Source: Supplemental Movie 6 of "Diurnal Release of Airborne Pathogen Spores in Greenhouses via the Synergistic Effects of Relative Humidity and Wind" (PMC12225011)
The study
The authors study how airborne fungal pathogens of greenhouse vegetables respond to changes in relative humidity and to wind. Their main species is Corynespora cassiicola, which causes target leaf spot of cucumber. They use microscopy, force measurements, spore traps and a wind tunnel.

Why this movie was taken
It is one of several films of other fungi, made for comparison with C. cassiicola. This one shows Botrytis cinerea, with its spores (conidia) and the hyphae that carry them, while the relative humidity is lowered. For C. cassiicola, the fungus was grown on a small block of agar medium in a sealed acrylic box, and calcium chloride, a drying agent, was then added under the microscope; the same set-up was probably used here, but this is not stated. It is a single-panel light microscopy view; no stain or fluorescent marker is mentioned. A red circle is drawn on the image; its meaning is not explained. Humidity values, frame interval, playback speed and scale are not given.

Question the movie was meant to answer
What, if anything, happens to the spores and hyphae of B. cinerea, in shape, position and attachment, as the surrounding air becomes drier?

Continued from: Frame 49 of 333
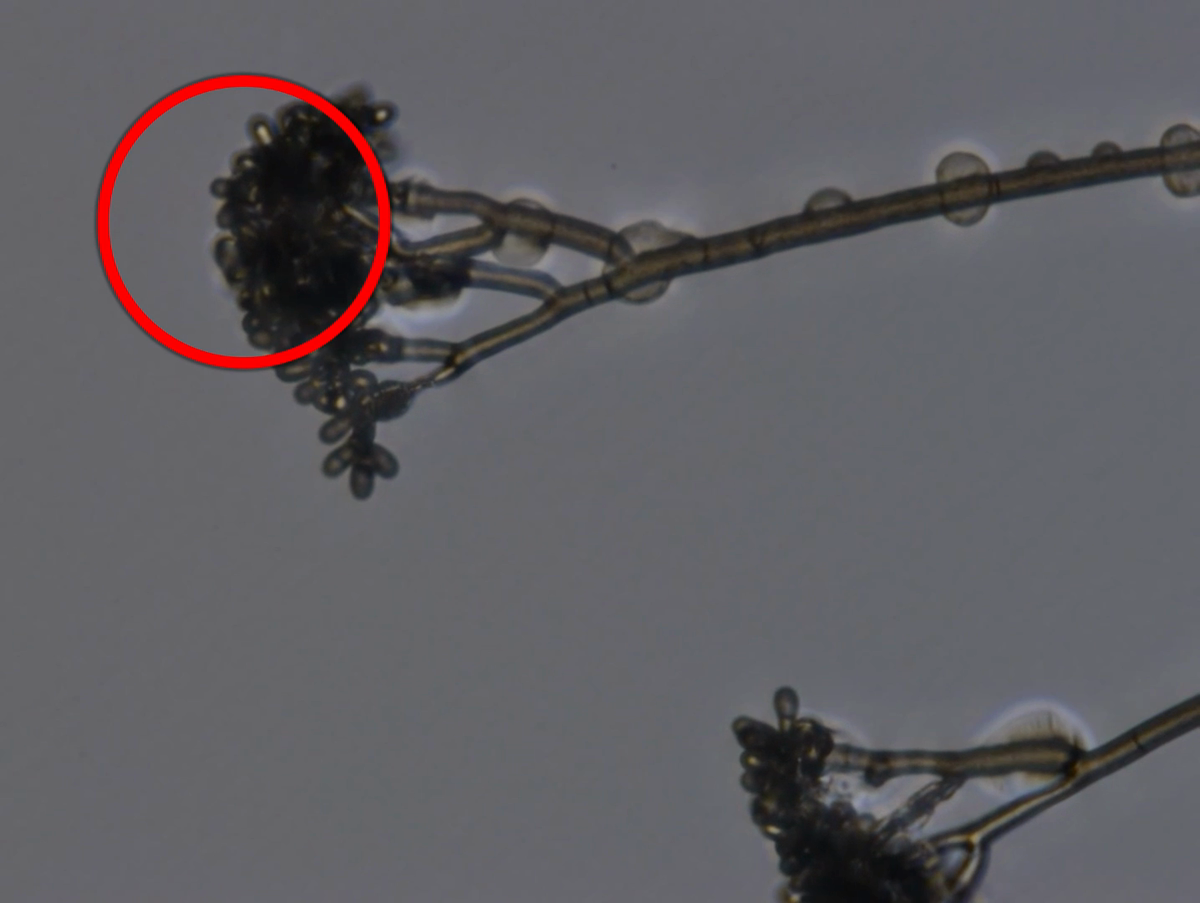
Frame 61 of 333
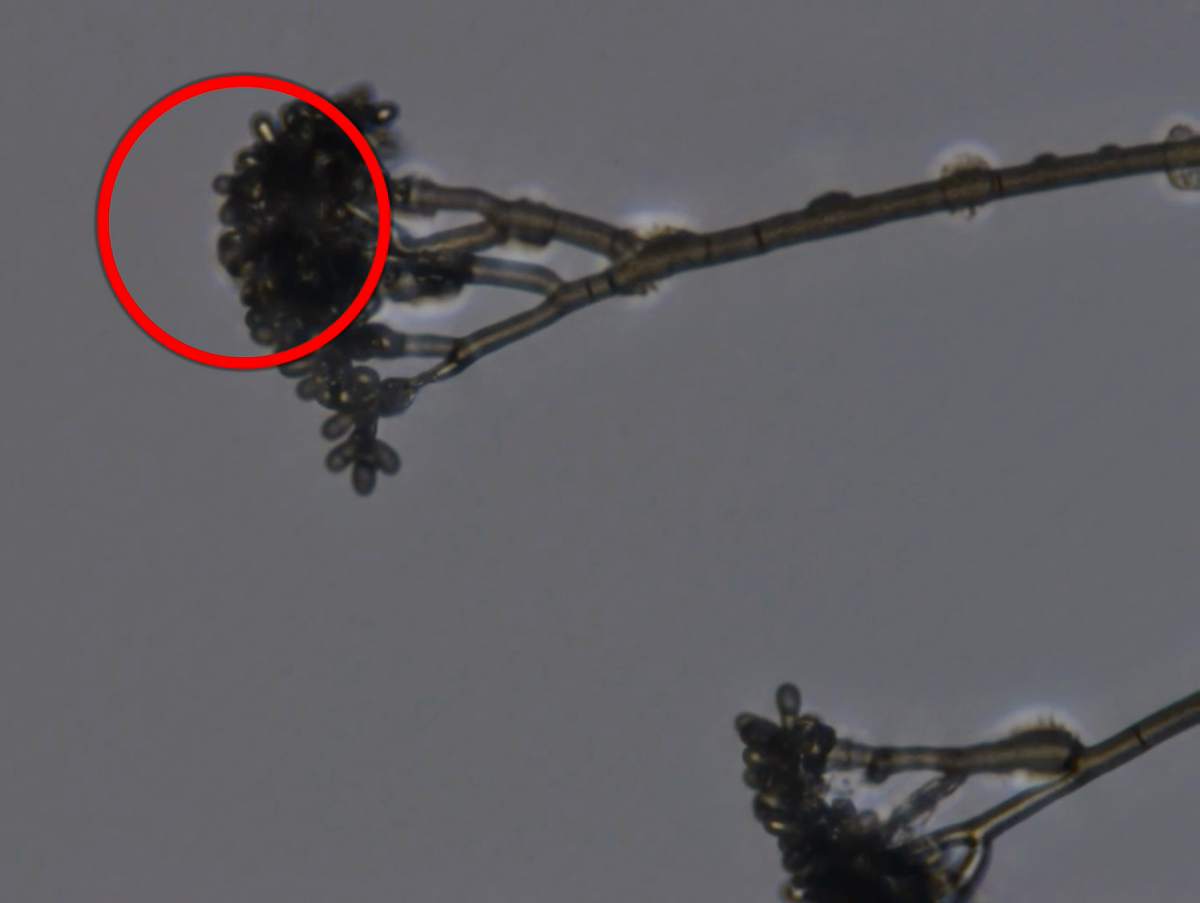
The air around the fungus is now drying: the droplets on both conidiophores lose their water and collapse onto the stalks. The one on the upper branch goes early, while those at the main fork and along the stalk hold their outline longer, then deflate quickly near the end. They do not vanish cleanly. Bristly, wrinkled residues remain, so these were probably exudates with solutes or a surface skin rather than pure condensed water. The radiating lines I noted on the second conidiophore's droplet were therefore probably an early sign of drying, and that droplet has now also sunk to a fringed crust.

The hyphae respond much less. Living branches keep their width, fork angles and untwisted axes, and the conidia visible at the cluster edges remain plump and attached. Exposed droplets can give up water directly, whereas walls and membranes probably slow loss from the cells, and stiff walls could hide falling turgor.

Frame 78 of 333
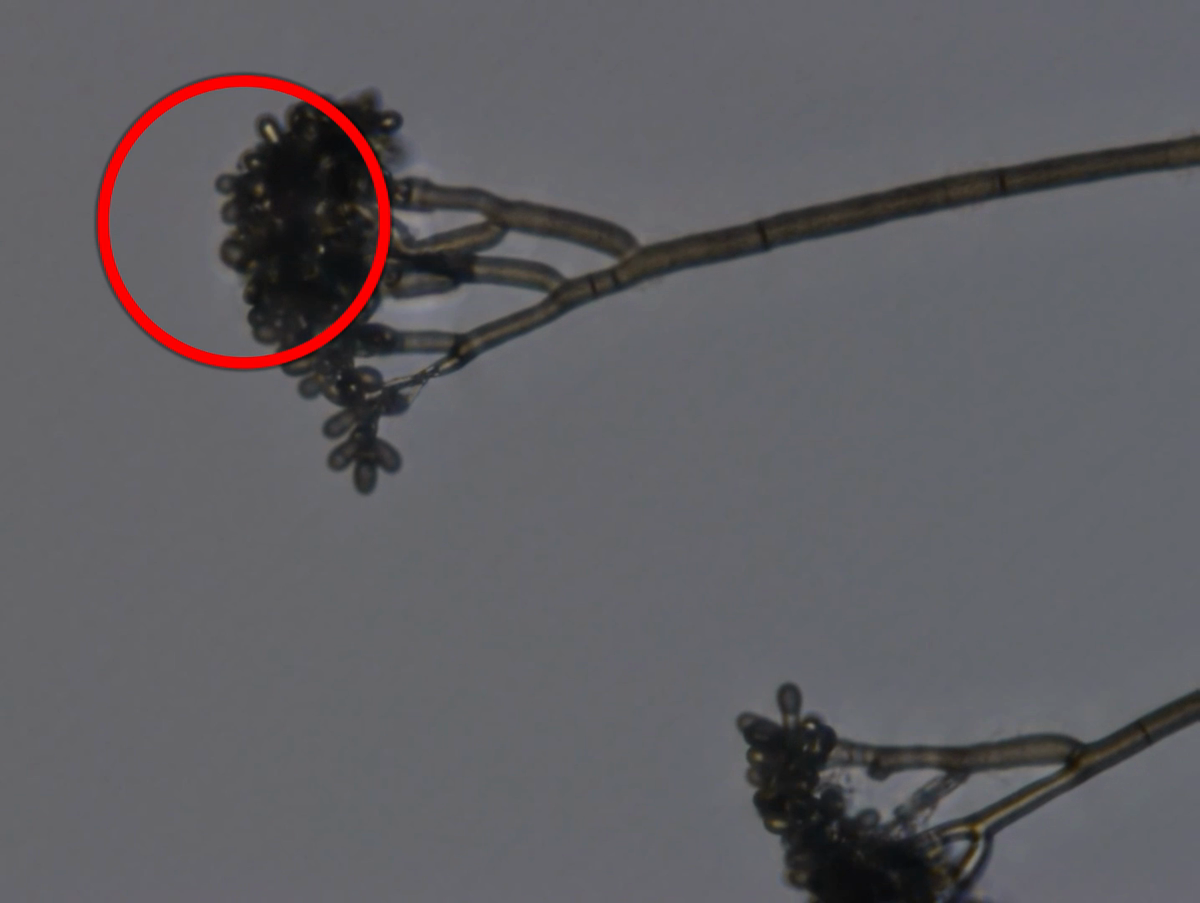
The remaining water clings to the conidiophores only briefly before drying away, exposing smooth, evenly wide hyphae at the forks and along the stalk. The bristly crusts shrink and almost disappear, so I was wrong to call them lasting residues: the droplets were probably mostly water, with too little solute or skin to leave more than the faint fringe still seen on the second conidiophore. What held the bristles up is unclear.

Beside the shrivelled strand, a rounded body at the base of the rosette empties into a thin, crumpled film. It could be a droplet retreating from the strand or a weak-walled spore-bearing cell collapsing. The rosette stays in place, so its attachment survives.

The living branches keep their angles and straight cross-walls, and none twists. The upper conidia of the main head settle slightly inward, perhaps as water between them is lost, but no conidium at the edge detaches.

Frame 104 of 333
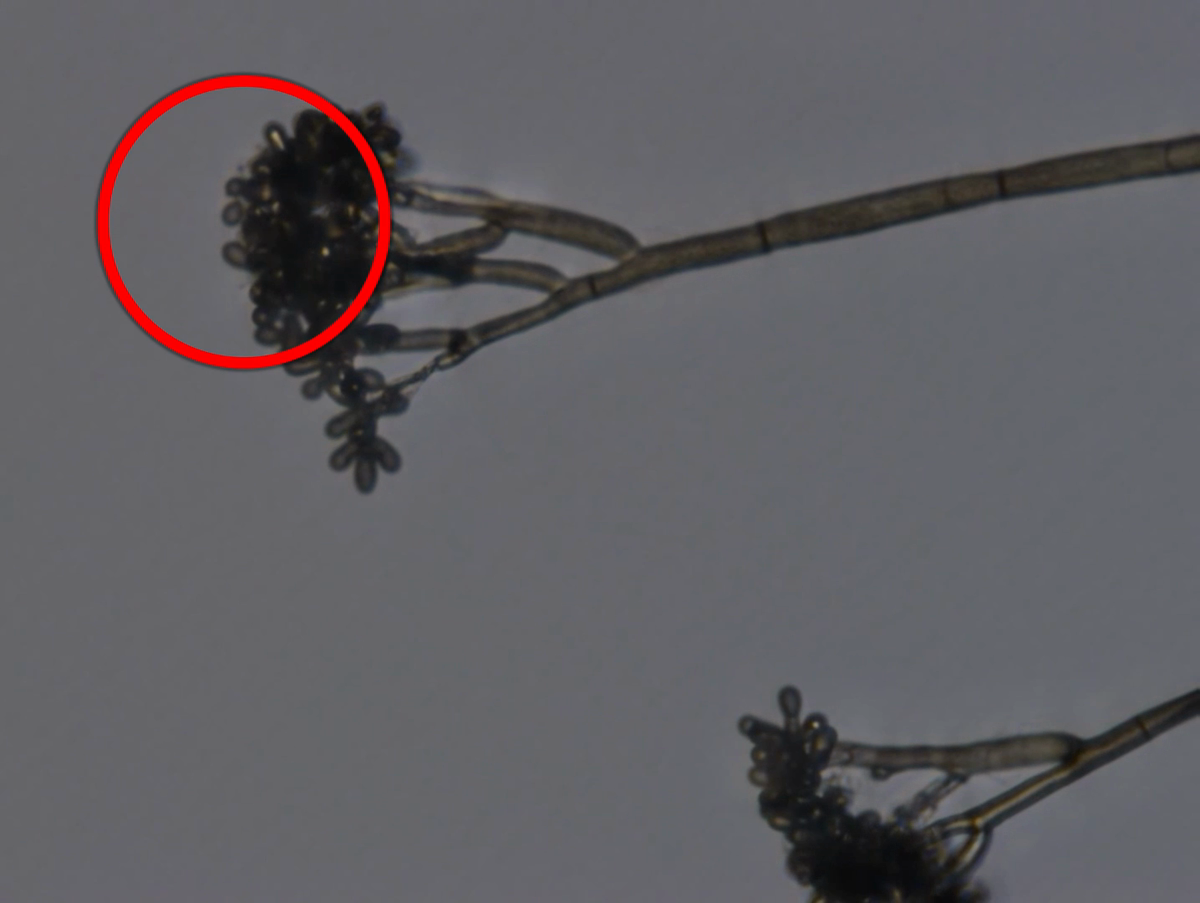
The conidiophore cells themselves now begin to fail: with the surface water gone, they are probably losing their own water until turgor no longer holds the walls out. The upper branch fades just behind the spore head, then caves in over the last third of the interval into a thin, flattened strip with a bright fold along it. A short branch in the middle of the head also flattens. The main stalk keeps its course, but its cells look about a tenth wider midway between septa while the septa hardly widen. The tube is therefore probably flattening toward a ribbon, with the cross-walls keeping their own stretch rounder.

This supports the earlier idea that stiff walls were hiding falling turgor. The clearest caving is in the terminal branches, probably because they are thinner-walled or farther from the water supply.

The head draws in toward its stalk, and its upper conidia move by about a third of a conidium's width, probably pulled by the shrinking supports. One oval conidium at the outermost edge hardly follows, though it still touches the head. Edge conidia stay plumper than their carriers and none has left. The axis shows no clear twisting yet.

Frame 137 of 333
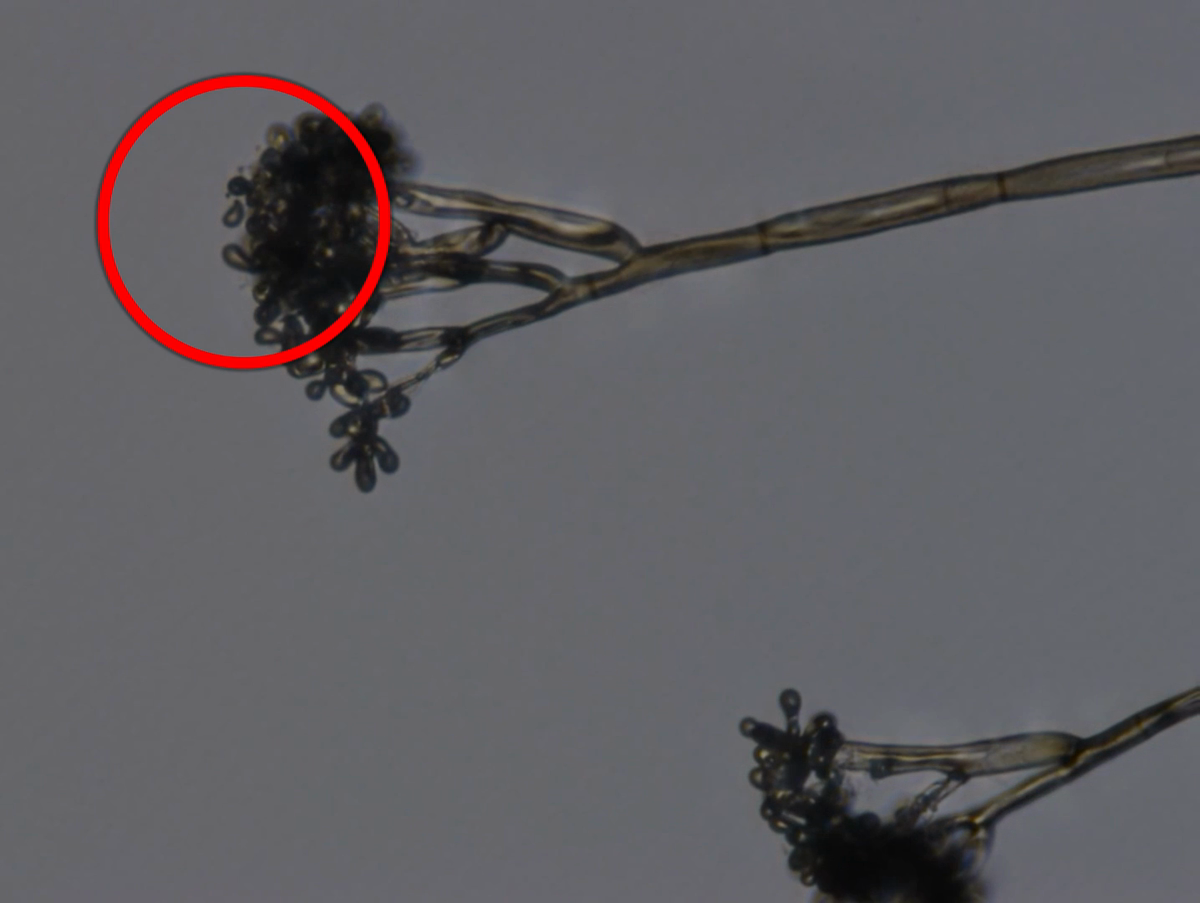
The shrinking spore head now pulls away from one of its conidia. Inside the circled region, the outermost oval conidium stays almost in place while the head behind it draws back. A gap appears beside it in about the first third of the interval and then widens until clear background shows around the spore. Its neighbour below keeps its connection, so this is a local separation, not general loosening. The oval has probably been released, but an out-of-focus denticle could still hold it.

The carriers collapse meanwhile, as cells probably lose water faster than it can be replaced. The upper branch's fold reaches its base and the broad segment near the fork caves into a trough; the middle and short branches crumple later. The second conidiophore's side branch has sunk in its outer part but is still fuller next to its fork, an outside-in order.

In the main stalk, lengthwise hollows deepen between septa while its flattened width holds, and the folds form no clear helix. The second stalk gains an oblique fold beside a septum, perhaps a turn in its plane of flattening.

Rosette spores and the second head's protruding spore become darker, with narrower bases, suggesting water loss. This qualifies my view that they resist drying.

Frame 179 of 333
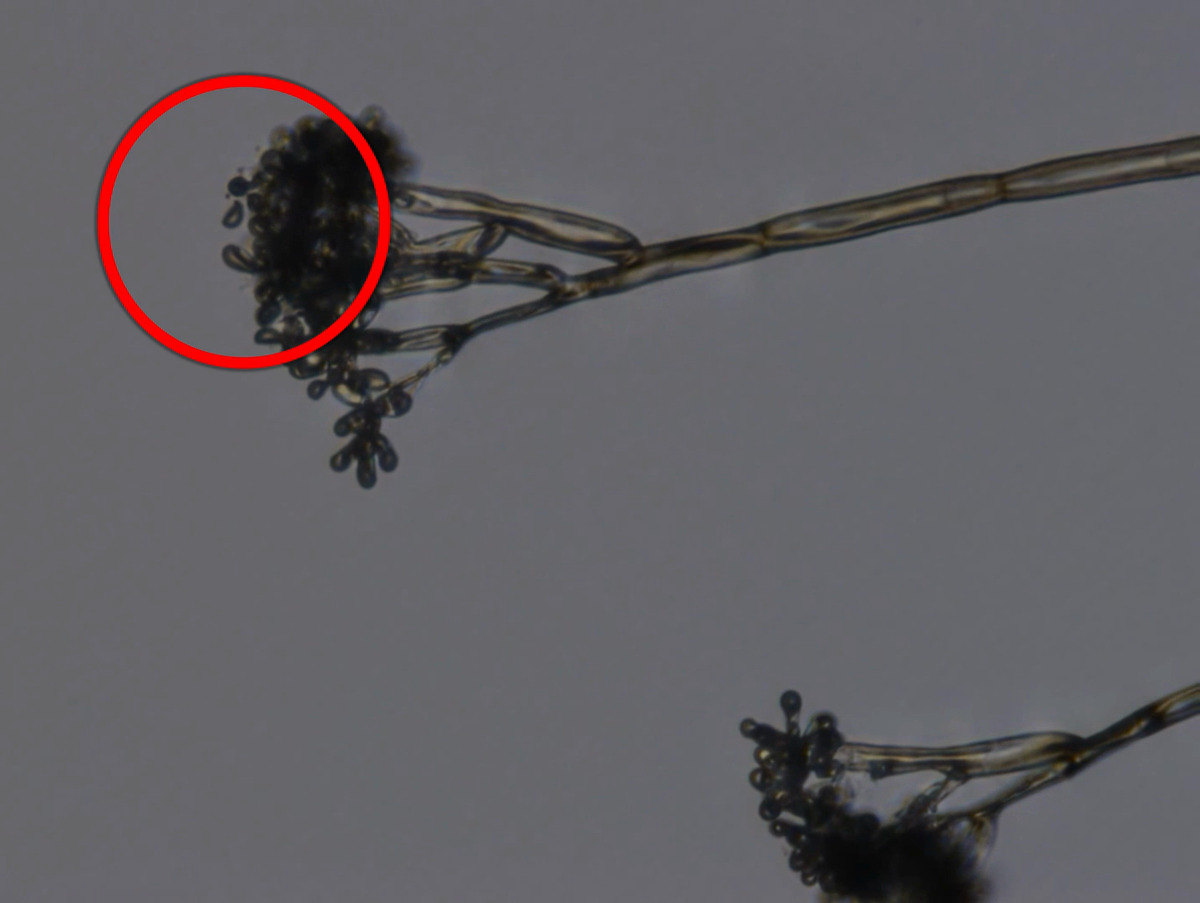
The collapse now reaches the base of the branches, completing the outside-in sequence, and then slows. The second conidiophore's side branch caves in during roughly the first half of the interval, and a fold runs along it almost to the fork. The main head's middle branch flattens over the same period. Later changes are slight, probably because these cells have lost most of the water whose loss can deform their walls.

The main stalk sinks into separate elongated hollows bounded by the septa while keeping its flattened width. Each cell therefore buckles as its own compartment, wider between septa than at them. The main stalk shows no clear twist, but the oblique fold on the second stalk sharpens beside its septum, which fits adjoining cells flattening in different planes.

The conidia also give way. The lowest rosette spore is now about a fifth narrower toward its base than before the collapse, and the elongated edge spore below the oval one is creased lengthwise. The gap around the oval conidium becomes nearly as clear as open background, so it no longer shows any visible link to the head. The other edge spores I can follow stay joined to theirs.

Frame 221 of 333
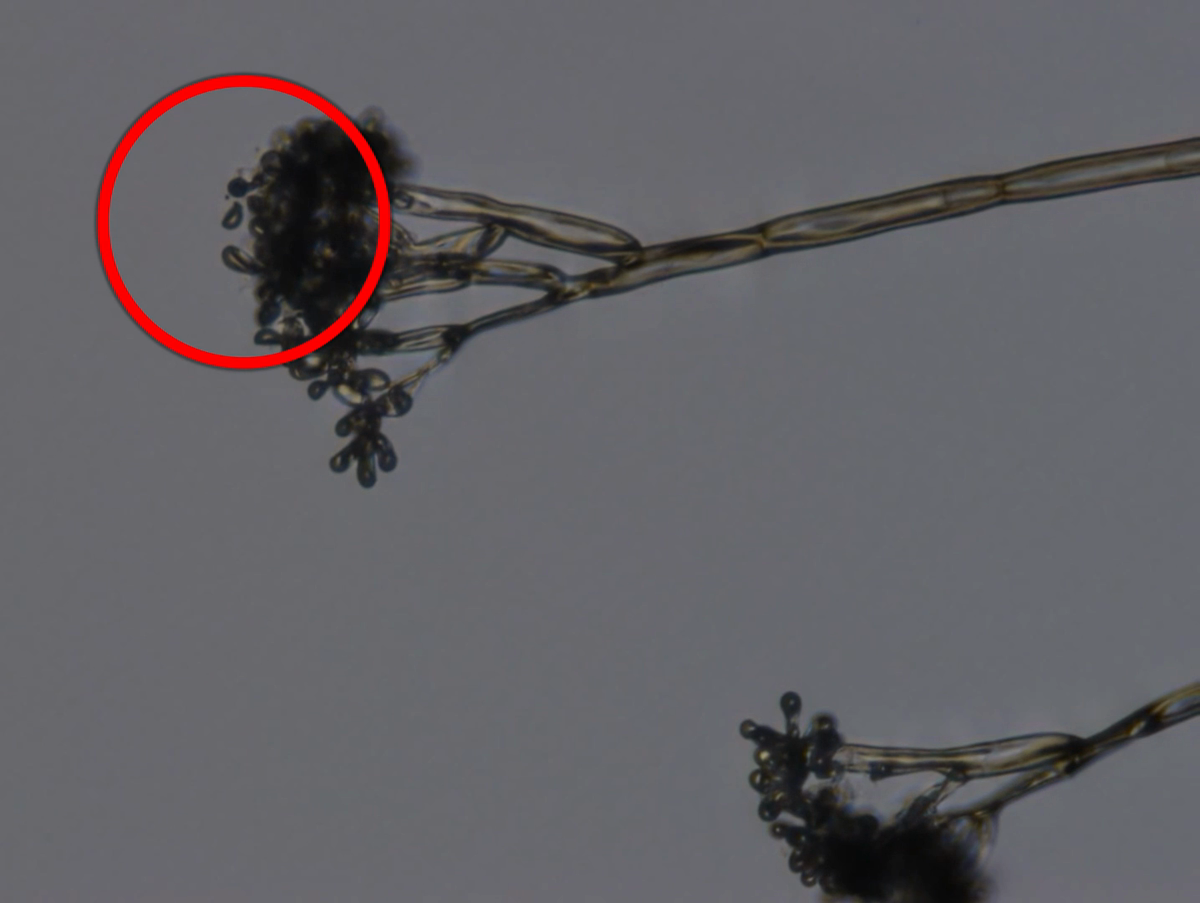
The collapsed conidiophores have now almost stopped changing. The hollows in the main stalk, still bounded by septa, and the folds in the branches keep nearly the same shape throughout, which supports the slowing seen earlier. The carrier cells have probably come close to water balance with the surrounding air, or their folded walls now resist further caving; a levelling-off of humidity would look the same.

The conidia still seem to be losing a little water. The isolated oval spore becomes slightly narrower and more angular, its outline shrinking by only a few per cent, and the lower rosette closes up a little. Their lag behind the stalk fits slower water loss through the spore wall, but these changes are near the limit of what can be resolved.

Neither stalk twists further or swings. The oval conidium keeps its place in front of the head without any visible link, while the other edge spores I can follow stay joined. With the carriers nearly still, drying is probably putting little new mechanical load on the denticles.

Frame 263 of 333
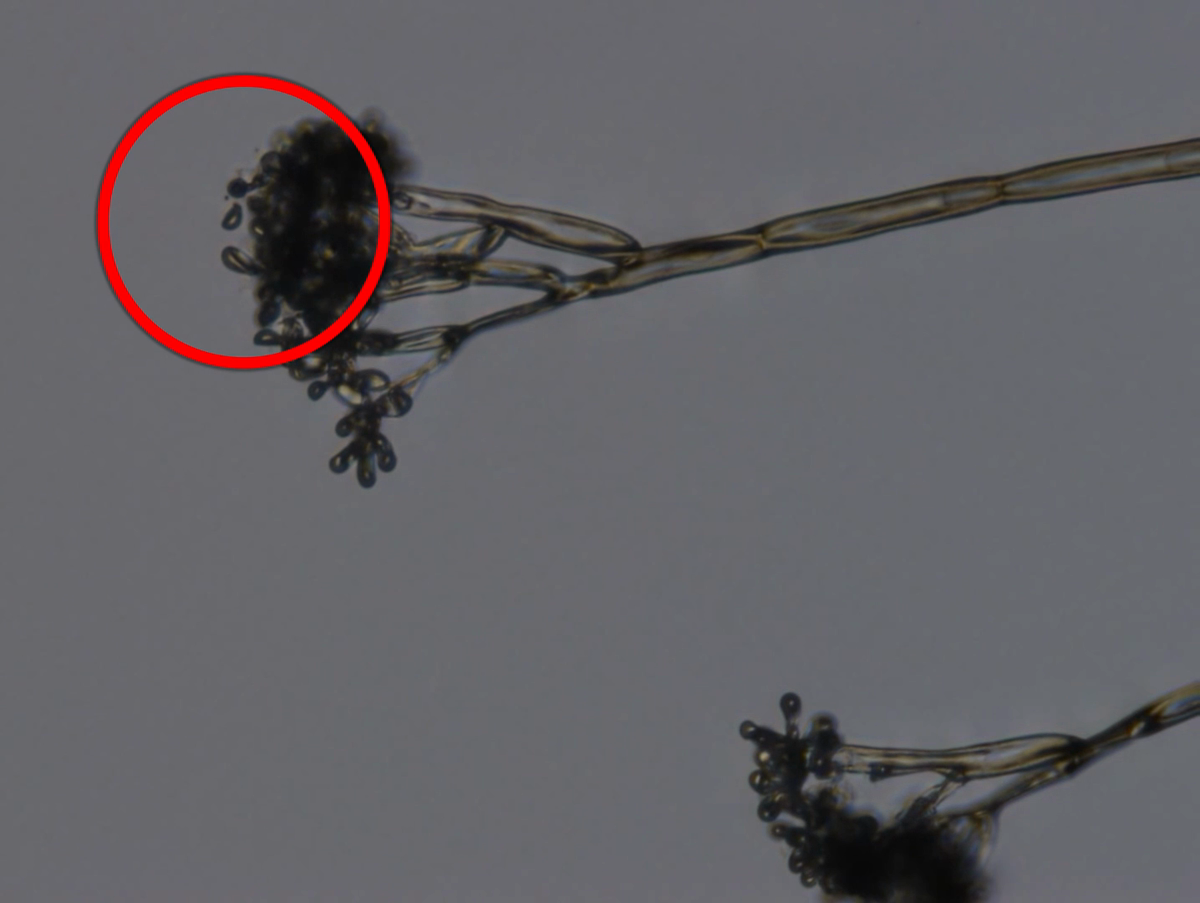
The fungus has nearly settled into its dried state. The branch folds and the hollows between the main stalk's septa keep their outlines apart from very slight sharpening, so the collapsed walls are probably near water balance with the air or too stiff to cave further. Without a humidity reading, I cannot tell these apart from drying that has simply stopped.

The conidia I suggested were still losing water change only at the limit of what can be resolved. The isolated oval one loses a few per cent of its outline at most, early in the interval, and the rosette spores sit slightly closer together. Any lag behind the stalk has therefore mostly run out.

No stalk twists or swings. The oval conidium neither drifts from the head nor returns to it, so the separation seen during the collapse does not progress. The other edge conidia I can follow remain with their heads, even on the shrivelled strand. Staying dry in apparently still conditions is thus not enough to free these; whether drying has weakened their denticles is untested without an added force such as wind.

